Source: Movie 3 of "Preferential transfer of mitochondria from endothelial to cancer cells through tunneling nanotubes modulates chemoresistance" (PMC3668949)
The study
The authors grow human cancer cell lines alone or with stromal cells (endothelial or mesenchymal stem cells) and use live confocal microscopy to study tunneling nanotubes, thin membrane bridges between cells, and what may pass through them.

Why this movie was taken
It is one of several time-lapses following neighbouring live cells. Red is WGA-Alexa Fluor 594, a lectin that labels cell membranes. The listed caption names only SKOV3 ovarian cancer cells in red, yet the frames also show a green cell. In the paper's co-cultures, green is eGFP in E4ORF1+ endothelial cells, so this may be an endothelial/cancer co-culture, perhaps with MDA-MB231 breast cancer cells (Movie 4) or OVCAR3 ovarian cancer cells (Movie 6). The red-only cell would then presumably be the cancer cell. Single panel; printed clock 00:00:00 to 01:01:21 (h:min:s), 60 frames, about 1 min apart if evenly spaced. No scale bar is visible in the two frames checked.

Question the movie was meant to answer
How do the cells and their membranes behave relative to each other over about an hour, and do any thin bridges between them change?

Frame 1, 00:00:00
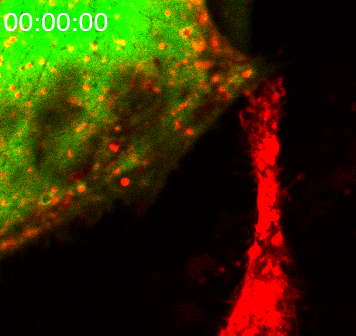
Two neighbouring cells are already joined at a narrow meeting point by fine cell processes. One fills its cytoplasm with eGFP, so it is probably the E4ORF1+ endothelial cell. The other carries only WGA and is presumably the cancer cell; the study's descriptions seem offset by one file, which would make it MDA-MB231, but this is unconfirmed. WGA binds sialic acid and N-acetylglucosamine on surface glycoproteins, and living cells internalise it, so it marks endocytic vesicles as well as plasma membrane. Tunneling nanotubes, known from other work, are thin, actin-based conduits giving cytoplasmic continuity, formed either by a growing protrusion or as cells in contact move apart (PMC13237313).

The eGFP cell is broadly spread, and its scattered WGA puncta are probably endosomes or lysosomes; dim cytoplasmic patches may be thin regions or organelles that exclude eGFP. The cancer cell sends a thick, heavily WGA-loaded arm to its neighbour's pointed corner, where its tip frays. Two fine eGFP-bearing processes leave that corner: a short stub toward the arm's near side, and a thread about as long as the arm is wide that reaches onto its tip. A dim eGFP sheet also extends past the tip. The thread is the best bridge candidate, but the arm holds no eGFP, so the thread may lie on the arm without opening into it. Spikes along the arm, one ending in a knob, look like filopodia or retraction fibres.

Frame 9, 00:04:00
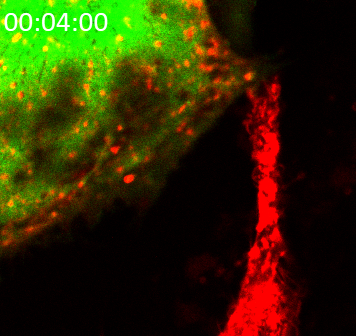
The cancer cell holds its thick arm in place while continually remodelling the membrane around it. A curled finger on the side facing the eGFP cell folds back into the frayed tip by about two minutes. Small WGA-outlined loops then appear at the tip and, later, along the shaft. These are probably ruffles or small blebs, driven by actin turnover and cortical pressure, though internal vesicles could also look like rings. Many fine spikes come and go within a minute or so, as filopodia do, but the knobbed spike on the far side keeps its place, so it is better explained as a fibre anchored to the substrate.

The eGFP cell keeps its fine thread on the arm's tip in every frame; the thread shifts sideways slightly and stays filled with eGFP, while the arm around it remains free of eGFP. That is stable contact without visible cytoplasmic transfer. Most WGA vesicles in this cell only jostle locally. One large vesicle near the free edge shifts slightly and elongates, and a row of puncta keeps its alignment, perhaps along a cytoskeletal track. The punctum in the pointed corner stays there.

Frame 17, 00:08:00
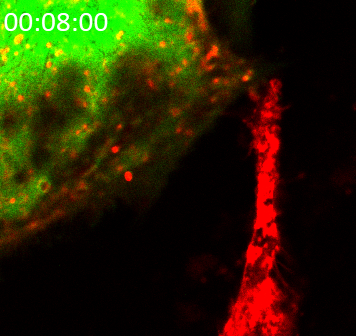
The eGFP cell keeps both the fine thread on the cancer cell's tip and a WGA-rimmed compartment near its free edge. The compartment has been there since the start as a ring of bright eGFP around an eGFP-poor centre; it changes in clarity, and by 6:30 brighter cytoplasm surrounds it. It is probably a macropinosome or swollen endosome, though a vacuole shifting relative to the optical plane would look similar. Many puncta toward the pointed corner and along the edge dim or blur together, so some have probably left focus rather than been transferred. The large vesicle rounds up and then lengthens along a new axis, so it is turning or deforming in place.

The cancer cell holds its arm steady. A pointed protrusion at its base extends until about 5:30 and is withdrawn by six minutes, and by eight minutes straight fibres run from the base on the side away from the eGFP cell, probably retraction fibres left as that edge draws in. The frayed tip becomes more compact. A longer spike points at the eGFP cell's edge around seven minutes and may touch it, but soon fades. The eGFP thread still ends on the tip, and no eGFP spreads into the arm.

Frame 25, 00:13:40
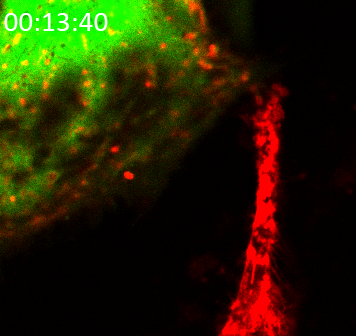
The cancer cell keeps its arm anchored but draws in its base and reorganises the membrane around it. The base is about a quarter narrower than at the start, and a fan of straight fibres stays attached on the side away from the eGFP cell, as expected of retraction fibres. At the tip, a WGA-outlined loop is clear by 9:30 and leans away from the eGFP cell; it lasts for several minutes, longer than the earlier spikes, and by 13:40 has become an irregular sideways lobe. It is probably a ruffle or bleb. Within the widening base, dense WGA patches give way to streaks, and a straight strand appears by 12:50 and is longer at 13:40. This could be a membrane fold under tension or a tubule drawn along the cytoskeleton, but it lies within the cancer cell and is not a bridge.

The eGFP cell still extends its thread to the arm's tip, dimmer than at the start as the whole cell dims. Its short stub now stands out and runs alongside a WGA-rich prong on the arm's near side. The ringed compartment keeps its hollow centre until about 11 minutes, then blurs and begins to fill in, consistent with shrinkage, collapse or loss of focus. The large vesicle reorients again after 11 minutes without travelling. The corner puncta stay on their own side.

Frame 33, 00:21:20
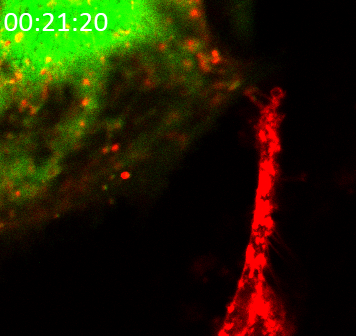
The contact between the two cells resolves into a fork whose inner prong contains material from the eGFP cell. Two prongs are apparent by 16:10. The outer one, part of the cancer cell, carries a hollow WGA-outlined loop by 20:00, probably a bleb, curled ruffle or large vesicle. The inner one carries eGFP along its length as well as WGA, so it is at least partly the eGFP cell's own stub, narrowed by 21:20 into a strand between the corner and the arm. The earlier eGFP thread to the tip becomes very faint. The strand is therefore an old contact being reshaped, and the best candidate for a thin bridge; its open continuity is unproven, and the arm beyond it remains free of eGFP. The straight WGA strand in the arm's base lasts to 20:00 and is lost by 21:20, while the base narrows further, to about two thirds of its starting width.

In the eGFP cell, the corner puncta rearrange and dim, and one comes to sit at the root of the inner strand by about 18 minutes; none is seen crossing. The large vesicle rounds up by 16:10 and barely travels, while a smaller punctum appears beside its neighbour by 20:00, without clear fusion. Small eGFP-bright spots, some paired with WGA, appear near the free edge from 17:50, possibly cytoplasm-filled ruffles or vesicles.

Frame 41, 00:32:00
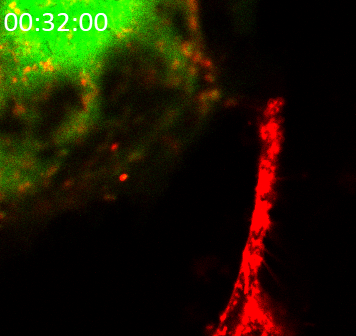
The two cells are pulling apart at their contact and stretching it into thin threads. The eGFP cell's corner draws back, faster after 28 minutes, and its WGA punctum at the contact moves with it by about one arm's width, which shows real retreat and towing rather than cargo transfer. Two faint eGFP-bearing strands span the gap between 22:40 and 28:00, so at first the link contains the eGFP cell's own cytoplasm; by 32:00 only a dim WGA-labelled link is clear. This fits cells in contact separating and leaving membrane bridges, a known route to nanotubes (PMC13237313), though a retraction fibre would look similar. The arm itself stays free of eGFP. The cancer cell loses the looped outer prong, so its tip is blunter and slightly shorter, and its arm bows near the base, perhaps under tension.

The eGFP cell keeps its faint lower margin almost in place while the cytoplasm inside it dims and the eGFP-poor areas widen. Spread regions are probably thinning, although the optical plane also seems to shift off the substrate, because small fixed specks there blur. Puncta gather along the corner's upper edge and in the cytoplasmic strip between the eGFP-poor areas. The large vesicle turns with little travel; its small companion's neighbour and the eGFP-bright spots fade.

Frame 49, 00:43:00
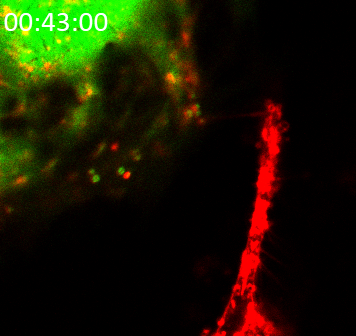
The retreating eGFP cell is drawing its remaining contact with the cancer cell into a taut membrane tether. The irregular link at 32:00 becomes a single straight thread by 37:20 and is about twice its 32:00 length by 43:00, as the corner keeps withdrawing and the cancer cell's arm stays put. This strengthens the case for pull-apart formation and fits a nanotube, although WGA cannot distinguish an open tube from a closed retraction fibre. The straight thread carries no detectable eGFP, but the eGFP cell has dimmed so much that a trace could be missed. The punctum at its eGFP-cell end retreats with the corner, and no cargo visibly crosses. At the arm's tip, membrane flares outward around 38:40 and becomes a ring at 40:00, with a small ring beside the shaft by 43:00; both are probably ruffles or blebs.

Inside the eGFP cell, puncta crowd the retreating edge. An intensely eGFP-loaded, WGA-poor body appears by the cytoplasmic strip at 34:40, lies over an arm's width away at 36:00 and is gone by 37:20; it may be a mobile vesicle or a drifting fragment. Small eGFP-rimmed rings become distinct by 41:20, including one beside the large WGA vesicle, with similar ones at the corner. They may be cytoplasm wrapped around vesicles or autophagic compartments; a focal shift could also reveal them. Their contact with WGA vesicles does not show fusion.

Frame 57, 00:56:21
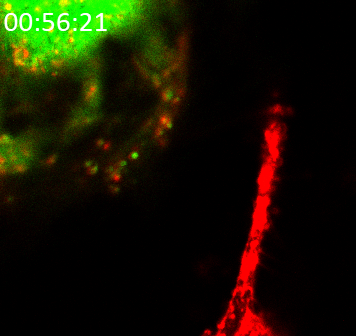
The eGFP cell keeps withdrawing, and the tether to the cancer cell becomes very faint without visibly breaking. Its WGA signal holds to about 46:20, then drops roughly fivefold from its 43:00 level by 51:20 and stays near that level to 56:21. Fixed specks on the substrate lose only about a fifth of their signal over that time, so bleaching alone does not explain the drop; the thread has thinned or left the optical plane. It remains a continuous straight line whose near end swings to follow the retreating corner, which argues that it is still attached. It runs along the border of a dim WGA- and eGFP-bearing sheet, probably an out-of-focus thin part of the eGFP cell, so that sheet's edge could contribute to the line. The pointed corner rounds off and retreats faster from about 48:00, perhaps as adhesion there gives way. The WGA puncta near the contact go with it, and no transfer is seen.

The cancer cell's arm stays anchored, but its tip spreads sideways and, from 54:40, appears separated from the shaft. It may be pinching off or joined outside the optical plane.

In the eGFP cell, a WGA-bearing strand lengthens along an eGFP-poor area from 48:00, perhaps a tubular endosome or membrane fold. A large WGA-rimmed ring is clear near the dense cytoplasm by 54:40, probably a vacuole or vesicle cluster.

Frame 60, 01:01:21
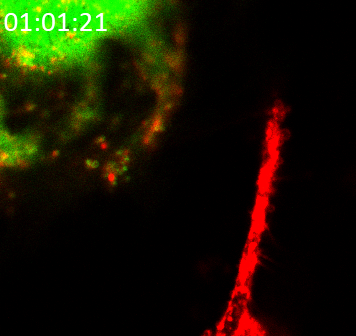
The two cells probably remain joined by an extremely thin membrane strand. A straight WGA line runs from the cancer cell's tip to the eGFP cell's edge in every frame through 01:01:21 and grows no fainter, so no break is seen, although a remnant lying between the cells, or the edge of the dim sheet beside it, could look similar. The eGFP cell's edge retreats only slightly, more slowly than before, with its puncta drawn into a streak along it. No cargo crosses, and the arm remains free of eGFP.

The cancer cell's tip narrows its gap and looks reconnected to the shaft by the end, which argues against pinching off and for a link that was out of plane. The small WGA loop beside the upper shaft, probably a bleb or curled ruffle, is still there and has lasted about ten minutes, far longer than a filopodium-like spike. Short spikes remain along the shaft and a few straight fibres at the base.

In the eGFP cell, the large WGA ring loses its hollow centre by 59:41, through collapse, clustering or loss of focus. An eGFP-rimmed ring dims and moves toward the WGA-bearing cluster, without clear fusion.

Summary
The eGFP cell, probably endothelial, withdraws from a WGA-loaded, presumably cancer cell, and the two draw their contact into a thin membrane tether. At 00:00 the cancer cell's thick arm already meets two fine eGFP-bearing processes from its neighbour's pointed corner: a thread onto the arm's tip and a short stub. For about 20 minutes the tip is remodelled through probable ruffles, blebs and brief spikes, and the stub becomes the inner strand of a fork by 21:20. The corner then retreats, faster after 28:00, and the link is a straight thread by 37:20. It is clear at 43:00, falls about fivefold by 51:20 and persists as a faint line to 01:01:21.

The arm shortens slightly, slims and bows, leaving probable retraction fibres at its base. Actomyosin contraction and loss of adhesion in the eGFP cell probably supply the pull; in other cells, partial loss of adhesion triggers such rounding and leaves retraction fibres (PMC10165398). Neither was imaged here. In that cell, eGFP-poor areas widen and WGA vesicles crowd the receding edge, but its faint lower margin holds almost in place until about 45 minutes. Bleaching and a focal shift exaggerate the dimming, though the towed WGA punctum shows the corner really retreats.

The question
The movie answers partly. The cells separate mainly because the eGFP cell retreats, while the cancer cell keeps its arm extended and its surface active (00:00, 21:20, 43:00, 01:01:21). The thin link is drawn from contact already present, part of it filled with eGFP (00:00 to 28:00); it lengthens and straightens (32:00 to 43:00), then fades without a seen break. This supports pull-apart formation of a nanotube-like tether, but a retraction fibre is equally possible. eGFP reaches the arm's tip inside the eGFP cell's own processes, yet the arm never gains eGFP, and no vesicle visibly crosses. One plane at intervals of 30 s, lengthening to 100 s, could miss fast or dim transfer and cannot prove open continuity.

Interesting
1. The tether may begin as the eGFP cell's own process. The eGFP-bearing thread and stub at 00:00, and two eGFP strands until 28:00, occupy the contact that is later stretched. Their presence is clear; that they became the tether, which has no detectable eGFP by 37:20, is a moderate inference. Labelling each cell's membrane with a different genetically encoded marker, imaged in z-stacks, would test this.

2. eGFP cells in the study's other films also pull away from neighbours and leave threads, including a film with only eGFP cells. Retreat therefore need not be a response to cancer cells; imaging stress or ordinary motility could cause it. Confidence is moderate from so few films. Lower light, longer intervals and unimaged control fields would separate these.

3. The eGFP cell shows small eGFP-rimmed rings beside WGA vesicles by 43:00, and similar structures cluster around the large vesicle at 01:01:21. They could be autophagic compartments, cytoplasm trapped between vacuoles, or a response to light stress. Their presence is fairly sure; their identity is not. LC3 and LAMP1 markers, with lower-light controls, would help.

